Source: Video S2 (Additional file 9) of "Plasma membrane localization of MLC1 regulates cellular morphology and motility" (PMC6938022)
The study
The authors ask what the membrane protein MLC1, which is mutated in a childhood brain white-matter disease, does in cells. They express normal or patient-derived MLC1 in COS-7 cells (a monkey kidney-derived line), and examine cell shape, movement and the actin cytoskeleton.

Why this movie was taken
To follow where MLC1 is inside living, freely moving cells over time. COS-7 cells were transiently transfected with normal (wildtype) human MLC1 fused to GFP, together with mCherry. mCherry (red) marks transfected cells and shows their outline; MLC1-GFP appears yellow where merged with mCherry. Single panel, 33 frames, 4 frames per hour (one every 15 min); printed clock from 0 to 480 min. Scale bar 25 µm. Expression level may differ between cells.

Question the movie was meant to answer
Where is MLC1-GFP in each cell over time, and does its distribution have any relation to cell shape, movement or contact with other cells?

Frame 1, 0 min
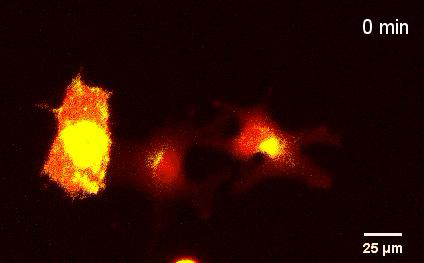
MLC1 is a multi-pass membrane protein, normally abundant in astrocytes, where it concentrates at cell-cell contacts and perivascular endfeet. Here COS-7 cells make it as a GFP fusion. It should be inserted into the ER, pass through the Golgi and reach the plasma membrane, while soluble mCherry fills cytoplasm and nucleus and so reports cell shape. COS-7 cells spread and crawl by actin-driven protrusion, so the movie can test whether MLC1 pools follow protrusions, retracting edges or contacts.

At the start, three main cells differ strongly in expression and shape, and they already touch or overlap. The middle cell's thin lamella, faint in mCherry, reaches the high expresser's flank, and two thin strands join it to the branched cell. The high expresser is compact, with short pointed projections. Its MLC1-GFP overlaps mCherry in a saturated central mass, where cell thickness and the nuclear mCherry make the MLC1 location unreadable, and in patches at one corner and along the side facing its neighbour. Those could be surface membrane, ruffles or a thicker, perinuclear part of the cell. The dim middle cell holds a small MLC1-GFP cluster beside its presumed nucleus, and the branched cell a compact spot near its centre; both are probably Golgi or other secretory or endosomal compartments. The middle cell's lamella, the strands and the branched cell's arms carry mCherry but little detectable MLC1-GFP, though weak surface protein could be missed. Untransfected neighbours would be invisible, so apparently free edges may touch other cells. One frame cannot show movement or trafficking.

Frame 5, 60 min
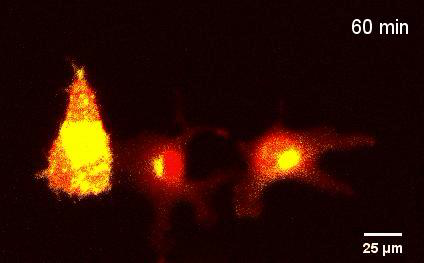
The branched cell is migrating away from its middle neighbour. Its body advances about 15 µm in the hour and its leading arms travel with it: the longer arm's tip advances about 24 µm, so it lengthens by roughly 9 µm, while the shorter one only keeps pace. The upper strand toward the neighbour thins and shows a gap by 60 min, but a second faint mCherry strand still joins the cells lower down, so they have not separated. This fits actin-driven protrusion ahead with partial adhesion release behind. The compact MLC1-GFP pool travels with the body and stays on the leading side of the presumed nucleus, as a Golgi often does in crawling cells. A new foot that widens from the cell's flank carries MLC1-GFP speckle at its end, so some protein does reach protrusions, as surface membrane or vesicles.

The high expresser stays put but reshapes: one end draws into a taper with an MLC1-rich tip, while MLC1-GFP remains strong in the broad base, above all on the side that meets the middle cell's lamella. The middle cell's body also stays put as it extends processes. Its juxtanuclear cluster brightens by about half, fills out and becomes more sharply bounded, through accumulation or better focus.

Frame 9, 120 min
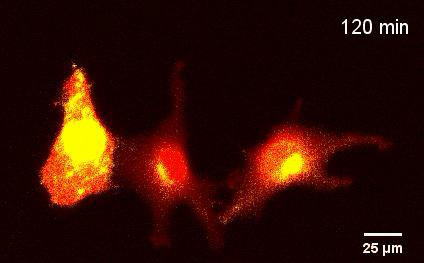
The branched cell has almost stopped travelling: its body shifts only about 4 µm while its processes keep moving. The longer leading arm gains roughly 11 µm, the shorter one pulls in by about 12 µm by 90 min and then re-extends, and the rear foot narrows and extends about 12 µm back toward the middle cell. Opposing traction may now hold the body. The foot's MLC1-GFP speckle reaches its tip, which from 105 min touches or overlaps a lengthening process of the middle cell. MLC1 was already in the foot at 60 min, before the tip arrived, so this meeting need not have recruited it. It is not a clean test, however, because a thin mCherry strand joined the two cells beforehand.

The middle cell remodels its processes around a nearly stationary body. It withdraws its arched strand by 75 min and steadily extends another process by about 20 µm, which stays MLC1-poor. Its juxtanuclear MLC1 cluster elongates along the nucleus, as a Golgi ribbon might.

In the high expresser, the base spreads outward, mainly on the side away from its neighbours, while its MLC1-rich patches shrink to scattered spots. Spreading therefore does not require strong local MLC1 enrichment; the patches may have been ruffles that flattened or membrane that was internalised.

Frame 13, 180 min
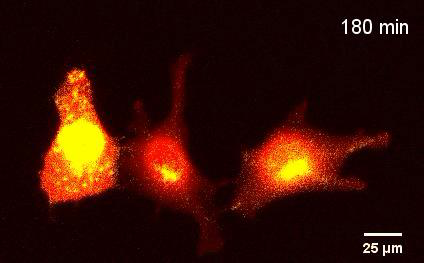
The middle cell is choosing among its processes while its body stays almost in place. It withdraws one lower process, nearly gone by 150 min, and broadens the end of the other into a foot, while a small new projection grows toward the high expresser's side. Its nucleus shifts several micrometres away from the retained foot while the MLC1-GFP cluster moves about 4 µm along the nuclear edge, so the cluster now lies between nucleus and foot. That could reflect Golgi-centrosome repositioning or simply nuclear displacement.

The branched cell's rear foot keeps meeting or overlapping the middle cell's process until 165 min, then pulls back about 10 µm, leaving a gap at its tip although a thinner strand still links the cells nearby. MLC1-GFP does not visibly build up there during the encounter, and speckle remains at the tip afterward. Its shorter leading arm gains about 10 µm, and MLC1-GFP speckle becomes clearer along both arms, so these protrusions are no longer MLC1-poor.

In the high expresser, the taper rounds into a blunt lobe as its large patches give way to small spots, probably endosomes or small ruffles. From 165 min its flank sends fine MLC1-GFP streaks over the middle cell's thin lamella, so MLC1-bearing membrane now lies in the zone where these two cells meet.

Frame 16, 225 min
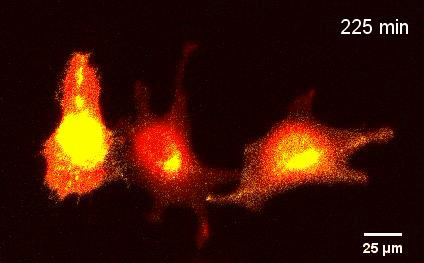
The middle cell reverses its choice: the broad foot it had kept collapses into a thin, beaded strand, while it advances a new protrusion toward the branched cell, reaching or overlapping that cell's flank by 225 min. Its MLC1-GFP cluster moves about 8 µm and swings round to the side of the nucleus facing the branched cell, so my earlier link between cluster position and the retained foot is weakened.

The branched cell re-extends its rear foot about 18 µm. Most of this happens by 195 min, and growth slows where the tip again meets or overlaps the middle cell's process. MLC1-GFP is strong along the foot and at its tip, but tip speckle was already there at 180 min while the tip stood clear, so this contact need not have recruited it.

The high expresser elongates its lobe about 11 µm as its base narrows, and MLC1-GFP spots give way to streaks along the lobe's axis. On its flank, a faint MLC1-GFP mesh grows where the edge withdraws and extends over the middle cell's lamella. The weak mCherry there suggests membrane with little cytoplasm, probably retraction fibres or a thin lamella. Because the mesh lies where two labelled cells meet, a contact-associated pool is also possible.

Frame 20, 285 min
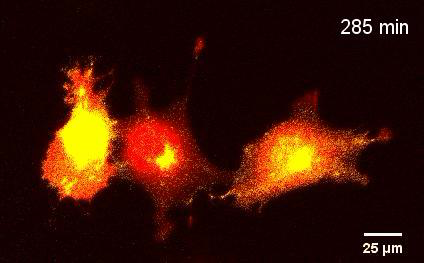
All three cells now retract processes, and withdrawal separates membrane from cytoplasm. The high expresser's lobe frays by 255 min, narrowing and leaving MLC1-GFP-bearing filaments along its former edges with relatively little mCherry, probably retraction fibres. Between 270 and 285 min the branched cell's longer leading arm and rear foot thin to beaded threads, the foot's clearly MLC1-rich and the arm still ending in an mCherry-containing bulb. Probably cytoplasm drains back under contractile tension while adhesions hold the tips. Threads have much surface and little volume, so this contrast supports MLC1 in the plasma membrane. The lobe's filaments lie at an apparently free edge, so contact with a labelled neighbour is not required, although the foot's threads end on the middle cell.

The middle cell's long upper process also drains to a faint thread with a bulb, and its beaded lower strand nearly vanishes as the adjacent process lengthens by about 12 µm. Its nucleus moves about 6 µm toward the high expresser and the MLC1-GFP cluster follows by about 4 µm, staying beside it as a persistent secretory or endosomal pool would. The thin zone where these two cells meet fills with mCherry as their thicker parts approach each other.

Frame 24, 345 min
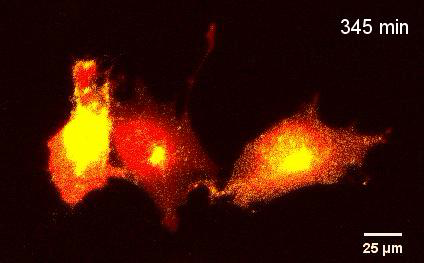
The cells re-use several of the membrane strands left by the last retraction. By 300-315 min the high expresser refills its frayed lobe into a blunt sheet, then narrows it again, leaving MLC1-GFP relatively strong along the edges. The branched cell fills in between its leading arms while its lower arm withdraws, leaving an MLC1-GFP speck, probably a residual adhesion. The middle cell's upper thread lengthens about 10 µm and regains mCherry, so my earlier draining was not committed retraction.

The middle cell's nucleus shifts about 6 µm toward the high expresser, its MLC1-GFP cluster travelling with it. These two cells have met through a thin lamella since the start; now their thick parts press together or overlap. The high expresser fills a short bridge between them from 330 min, where faint MLC1-GFP already lay. Cytoplasm enters the bridge first: mCherry rises sharply while MLC1-GFP changes little, although saturation hides the main interface. The MLC1-rich rear strand of the branched cell thickens beside the middle cell by 345 min. Contact might stabilise it, but added membrane or overlap could equally brighten it.

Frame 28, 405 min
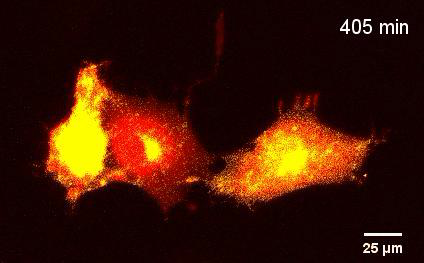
The branched cell is reversing its polarity, pulling in its former front while spreading a broad MLC1-speckled margin toward the middle cell. Its leading arms, still extended at 360 min, shorten into a blunt edge by 405 min, leaving specks. The rear strand thickens at 360 min but is interrupted by 375 min, and an MLC1-rich remnant stays beside the middle cell. Contact therefore did not stabilise the strand, as I had suggested. Several short spikes along its upper flank hold mCherry but little MLC1-GFP, so thin processes are not always MLC1-rich.

The high expresser contracts its base into a ragged, spiked edge as its saturated mass rounds and shifts about 6 µm that way. Its lobe tapers and becomes richer in MLC1-GFP, perhaps because membrane is gathered into a smaller, thicker process. The lower bridge to the middle cell also changes: from 360 min its MLC1-GFP brightens by about 40% and stays high through 405 min, well above the middle cell's own margin. This is the clearest rise at a labelled contact so far, but it follows the bridge's filling and does not exceed the high expresser's base by much, so thicker or gathered membrane could explain it without recruitment.

The middle cell withdraws its lower process, while its MLC1-GFP cluster elongates along the nuclear edge, again like a Golgi ribbon. Speckle now spans to the lobe's base, but overlap could explain this.

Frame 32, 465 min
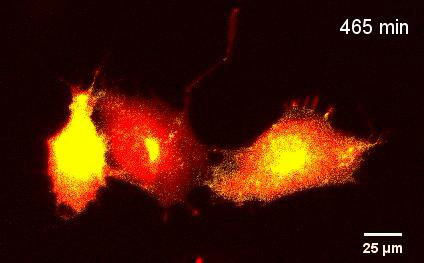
The high expresser is shifting its cell mass toward its base, withdrawing the lobe and re-spreading the opposite edge. The lobe shortens by about 15 µm, half of it by 420 min, and leaves a thin MLC1-GFP-bearing thread at its tip, probably a retraction fibre. The spiked base fills into a smooth wedge by 435 min and advances about 8 µm, so its earlier contraction was temporary. MLC1-GFP patches there give way to a diffuse signal that rises inside the wedge but not at its advancing rim, again showing spreading without strong enrichment at the edge.

As the lobe narrows, the layer beside it thins, although weak mCherry still links it to the middle cell. The lower bridge persists, but its MLC1-GFP fades after 420 min to roughly its level before 360 min, so the earlier brightening was temporary. The middle cell's long thread straightens and swings toward the branched cell, mostly MLC1-poor, so thinness alone does not predict MLC1-GFP signal. Its juxtanuclear cluster changes outline but persists.

The branched cell's body moves only about 4 µm, and its former front tapers into an MLC1-speckled point, so the polarity reversal I proposed has not become sustained migration. The MLC1-rich remnant beside the middle cell disappears by 435 min.

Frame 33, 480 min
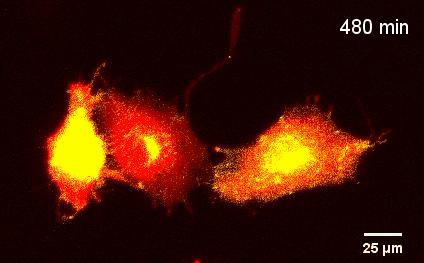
The high expresser is gathering its contents toward the body while its ends stay anchored. The brightest MLC1-GFP recedes about 9 µm from the lobe, whose tip keeps its mCherry, probably because the tip is thinner and internal MLC1-rich membrane has moved out. Saturated mCherry could hide a matching loss of cytoplasm. The base wedge narrows and breaks into spikes, leaving an MLC1-speckled thread at its tip, so the re-spreading I described did not last. Again, MLC1 marks membrane left behind as an edge withdraws.

The branched cell pulls its rear margin about 4 µm back from the middle cell and loses most of its upper mCherry spikes, while MLC1-GFP threads persist at its opposite point.

The middle cell keeps its juxtanuclear cluster, with a faint arc along the nucleus, perhaps ER or nuclear envelope. Both bridges to the high expresser persist, the lower one back near its earlier MLC1-GFP level. Over eight hours the labelled cells were never fully apart, so contact cannot be compared with its absence. MLC1-GFP appeared at their contacts, in the flank mesh, the rear foot and briefly the lower bridge, but also at remodelling edges without a labelled neighbour, and no contact kept a lasting build-up. Untransfected neighbours remain unseen.

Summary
These COS-7 cells remodel continually: they push out processes, attach them and pull many back. MLC1-GFP probably travels through secretory and endosomal compartments to the surface, while mCherry reports cytoplasm. The three cells touch or overlap from the start, through the middle cell's thin lamella on one side and faint strands on the other. By 60 min the branched cell advances about 15 µm with its main MLC1 pool on the leading side of the presumed nucleus. From 120 min it largely stalls, then withdraws its arms and broadens by 405 min. The middle cell exchanges one process for another while its nucleus drifts toward the high expresser, and their thick parts press together by 345 min. The high expresser grows a lobe by 225 min, frays it by 285 min, refills it by 300-315 min and shortens it from 405 min. Retraction around 285 min leaves MLC1-rich threads with relatively little mCherry, as expected if some MLC1 is in the plasma membrane. MLC1-GFP and mCherry both brighten in the two dimmer cells, probably because transient expression accumulates.

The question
The movie answers partly. MLC1-GFP occupies a persistent juxtanuclear pool in the middle and branched cells (0-480 min), plus speckle along surfaces and processes. It is often prominent in narrowing or retracting processes (285, 480 min), but spreading occurs without strong enrichment at the edge (120, 435 min), and some thin processes stay MLC1-poor (405 min spikes, the middle cell's thread). At labelled contacts MLC1-GFP is often present but gives no clear sign of lasting recruitment. It was in the branched cell's foot before the tip met the middle cell (60, 180 min). A mesh lay between high expresser and middle cell from about 165 min. Their lower bridge brightened by about 40% at 360 min, after it had filled with cytoplasm, and faded after 420 min. In HeLa cells MLC1 reaches the surface alone but needs its partner GlialCAM to reach junctions (PMC6873532); whether these cells make GlialCAM is unknown. Saturation, overlap and unseen untransfected neighbours limit this. In the study's companion movies, the tracked wildtype MLC1-GFP cell hardly leaves its place and has a bright central pool, puncta and MLC1-filled thin processes, while the tracked GFP-only cell crosses over half the field. With one tracked cell each, and no mCherry-only cell here, this cannot show whether MLC1 drives shape or movement.

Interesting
First, the middle cell's MLC1 pool changes sides of the nucleus. The cluster starts on the side facing the high expresser, passes beneath the nucleus and faces the branched cell by 225 min. Until then cluster and nucleus move in largely opposite directions, the cluster by about 10 µm. Afterward both travel together toward the high expresser, by roughly 13-17 µm up to 390 min. A pool simply left behind by a moving nucleus does not explain this; a Golgi-centrosome that swings round and then follows the nucleus fits better. I am confident of the side switch but not of the compartment; Golgi and centrosome markers with nocodazole would test it.

Second, retracting cells leave MLC1-rich threads (285 min). MLC1 could be retained at adhesions, or these threads could simply be membrane with little cytoplasm. I favour the latter, moderately; a membrane-targeted fluorescent protein beside MLC1-GFP would separate the two.

Third, the bridge between high expresser and middle cell gains MLC1-GFP for about an hour (360-420 min) and loses it while the bridge persists. It could be contact-dependent gathering or just thicker membrane in a contracting cell. I lean to the second, with low confidence; a membrane marker beside MLC1-GFP, with and without GlialCAM, would test it.

